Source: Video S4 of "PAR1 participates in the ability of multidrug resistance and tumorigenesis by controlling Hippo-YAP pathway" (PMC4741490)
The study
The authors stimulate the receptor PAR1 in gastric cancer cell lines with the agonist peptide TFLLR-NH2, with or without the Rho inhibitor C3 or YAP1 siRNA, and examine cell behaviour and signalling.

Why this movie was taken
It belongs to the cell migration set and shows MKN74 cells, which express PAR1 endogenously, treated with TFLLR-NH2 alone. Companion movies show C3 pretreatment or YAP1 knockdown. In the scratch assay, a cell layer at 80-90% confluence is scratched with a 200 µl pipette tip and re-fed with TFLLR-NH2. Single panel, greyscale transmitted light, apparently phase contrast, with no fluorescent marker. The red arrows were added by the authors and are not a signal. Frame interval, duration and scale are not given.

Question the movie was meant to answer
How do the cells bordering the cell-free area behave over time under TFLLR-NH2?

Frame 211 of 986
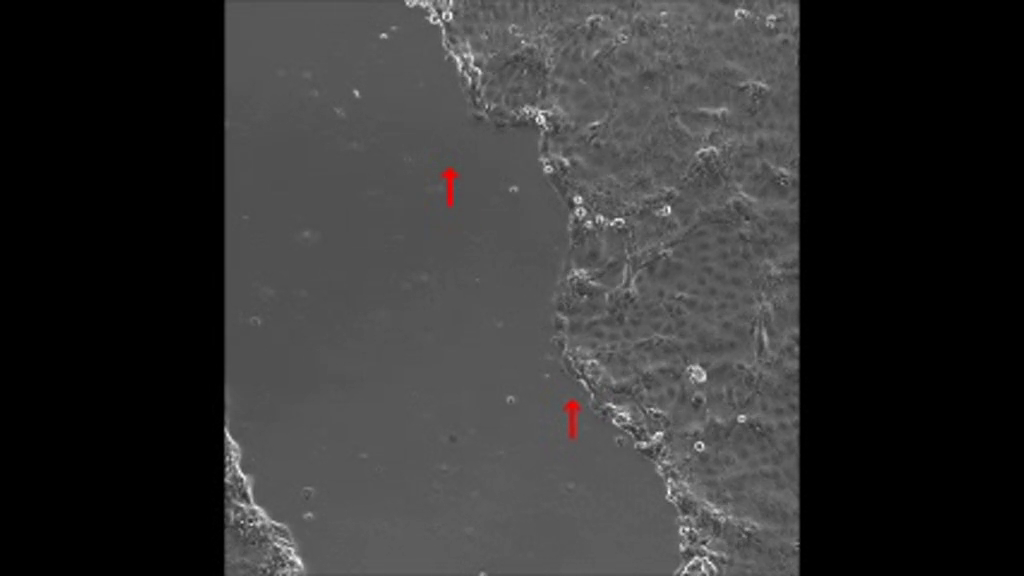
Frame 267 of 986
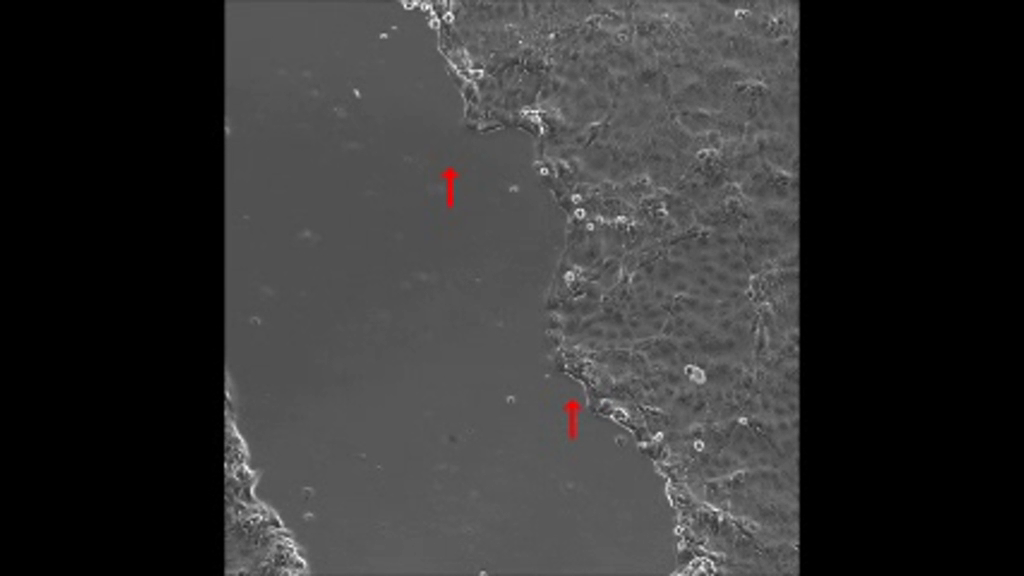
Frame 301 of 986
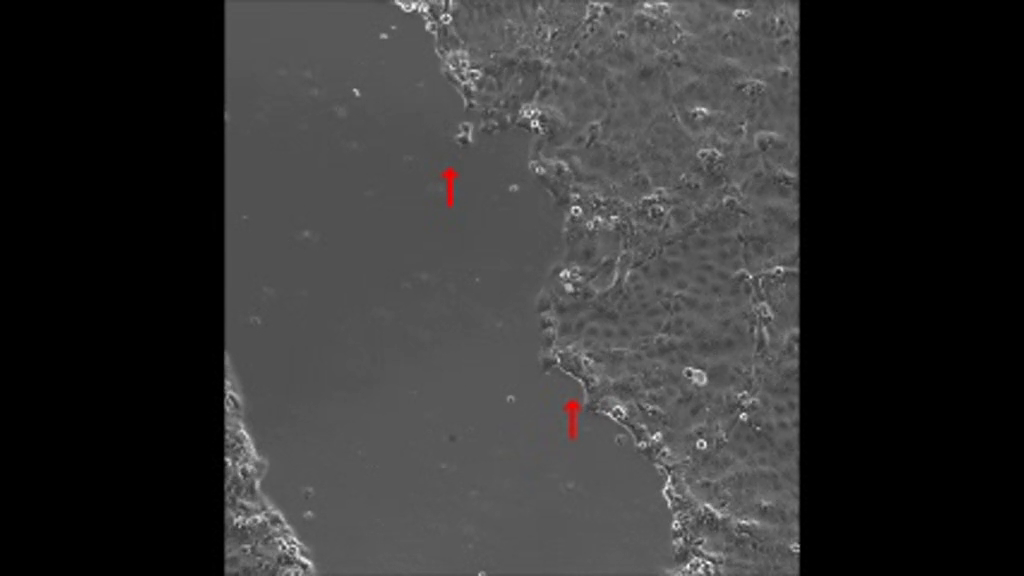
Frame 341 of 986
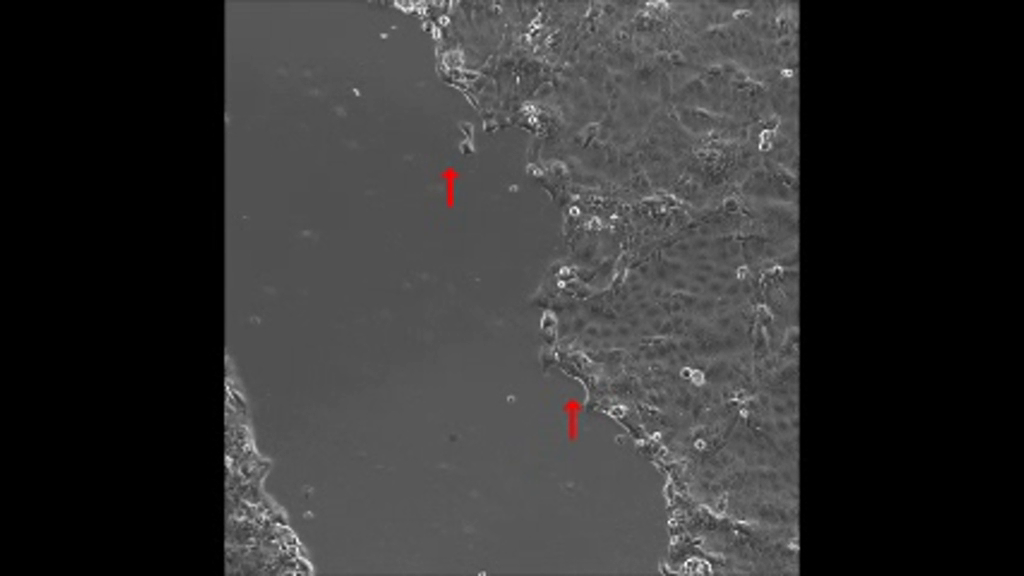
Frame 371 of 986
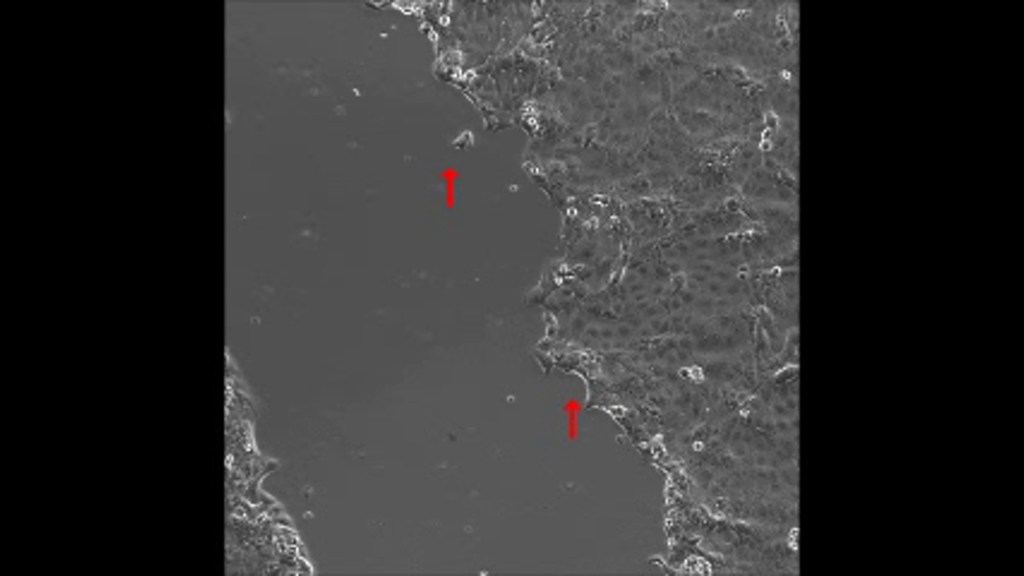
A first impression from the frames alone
One border segment gives back its early gain and ends near its starting line while its neighbours hold. Seen: the edge beside the lower arrow advances until about frames 211-267, curves into a smooth bright arc (301-393), flattens (477-481), then recedes. From about 561 to 981 the recess lies farther from the gap than the earlier arc did and close to the frame 1 edge, while the tips on either side keep more ground. From about 561, rounded bright cells also collect just behind it and many stay rounded. The notes treated this as a fixed or cycling arc; over the whole movie it is a net local reversal. Inference: sustained contraction may drag back a poorly gripping segment, or crowded, damaged or dying cells there may have lost the ability to spread. A smooth arc alone does not show a RhoA-driven cable.

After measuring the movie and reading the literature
One stretch of wound edge slips back
In a scratched layer of gastric cancer cells that is otherwise closing, one short stretch of the border loses most of its early gain while the cells just behind it stay nearly still, so it looks as if a border cell drew in and rounded up rather than the sheet being dragged back.

In one field of MKN74 cells under TFLLR-NH2, one stretch of the wound border gives back most of its gain (1 event, 1 movie). The cause is untested: the film is unlabelled, there is no vehicle movie, and myosin, adhesion, death and laser tests cannot be run here.

What is seen is firm. The movie holds 66 real images and debris barely drifts. The centre of the stretch rises to 35 px by frame 293 and ends near 7 px. Its upper flank loses half its peak by this measure; the border below keeps advancing. Three mask thresholds agree, and a parallel line by the anchor cell shows that the loss is narrow. The lost ground forms one 1750 px2 patch, against 291 for the next in the field.

The first reader's single arc is really two. The first, at frames 263-459, is filled and flattened. The edge then drops about 20 px locally and a second arc forms deeper. During that step the cell marking the lower end stays put, a border lamella is lost and a round cell appears at the margin.

Is the sheet dragged back? During the early advance, border tissue and edge move together in this band (2.18 and 2.23 px per image). During the steep step the edge moves back 1.97 px per image but the tissue only 0.37 +/- 0.38. Bulk drag is thus at most a minor part of the step, and withdrawal of one or few border cells fits best (about 50%). Measurements against this: inward flow is small but mostly of one sign, later loss in the upper flank may include drag, and sideways flow toward the tip is present before the step and in a non-retreating band, so it does not identify the cause. Contraction within the edge cell remains possible.

Crowding behind the edge mostly follows: 5-6 rounded cells in the box during the step, 12 by frame 665, though the box began with 9 and rounding rises field-wide. It may hinder recovery.

Neither of 2 comparable movies (C3, YAP siRNA; one field each) has a retreat this large, but the C3 field has a higher total share of lost ground, in a clump-disturbed mask. Both have smooth arcs, so an arc alone does not indicate a Rho-driven cable, as the reader warned.

The paper does not report it in text, supplement, Figure 2 or Figure 6. Local wound-edge retraction is already known, with a tested channel, in keratinocytes (PMC8577841). This is one well-measured new case.

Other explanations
1. Contractile arc or poor grip pulling the segment back (about 25%). For: smooth arcs before and after the step, slow loss at 293-459, persistent small inward flow; in the upper flank after 695 tissue flow (-0.37 +/- 0.24) could explain about half of the edge speed (-0.80), so some drag there is possible. Against: anchor fixed, tissue nearly still during the steep step, first arc already filled then. Contraction confined to the edge cell itself is not excluded. Arcs stand in the C3 movie without comparable retreat, but residual Rho activity cannot be excluded.
2. Crowding, damage or death removing spreading ability (about 20%). For: rounded cells end densest behind this recess, one remains round very long, and a border cell rounds in the step itself. Against: most of the build-up, 5-6 to 12, comes at 605-665, after the step, and rounding rises field-wide. Density is slightly up already during the step, so a small early contribution is open.
3. Drift, overlay or segmentation artefact (under 5%): debris nearly still, three thresholds agree, visible by eye.
4. PAR1-specific effect: not testable.

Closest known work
NEAREST OPENED: PMC8577841, scratched mouse keratinocyte monolayers, PIEZO1 enrichment at some wound-edge regions followed by localized edge retraction, kymographs from 10-min images over 16.6 h. Same: local backward movement of one stretch of a scratched sheet edge. Differs: cell type, labelled channel, mechanism tested. Left as new here: only the case (MKN74 with TFLLR-NH2) and the description of a stepwise loss with two successive arcs.
PMC6110746 (opened in passages): after an imposed stretch, marginal protrusions retracted within ~60 min, ascribed to pull from existing leaders. Same: loss of protrusion beside a leader. Differs: imposed stretch.
Abstract only: PMC12527913 (crawling at convex, purse-string at concave edges), PMC4309897 (contractile cables over non-adherent gaps), PMC2933627 (PAR1 in MKN45 invasion). None is reported there as a net reversal.

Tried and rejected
Drift; threshold effect; uniform retreat; bulk backward flow as main source of the steep step, with the advance phase as positive control and a recovered 2,1 px imposed shift; rounded-cell build-up as sole trigger. My own first wording, that sideways flow to the tip marks the step, was cut back: it is also present before the step and in a non-retreating band. An earlier figure of ~3 px/image for the edge was a by-eye local maximum; the band mean is 1.97.

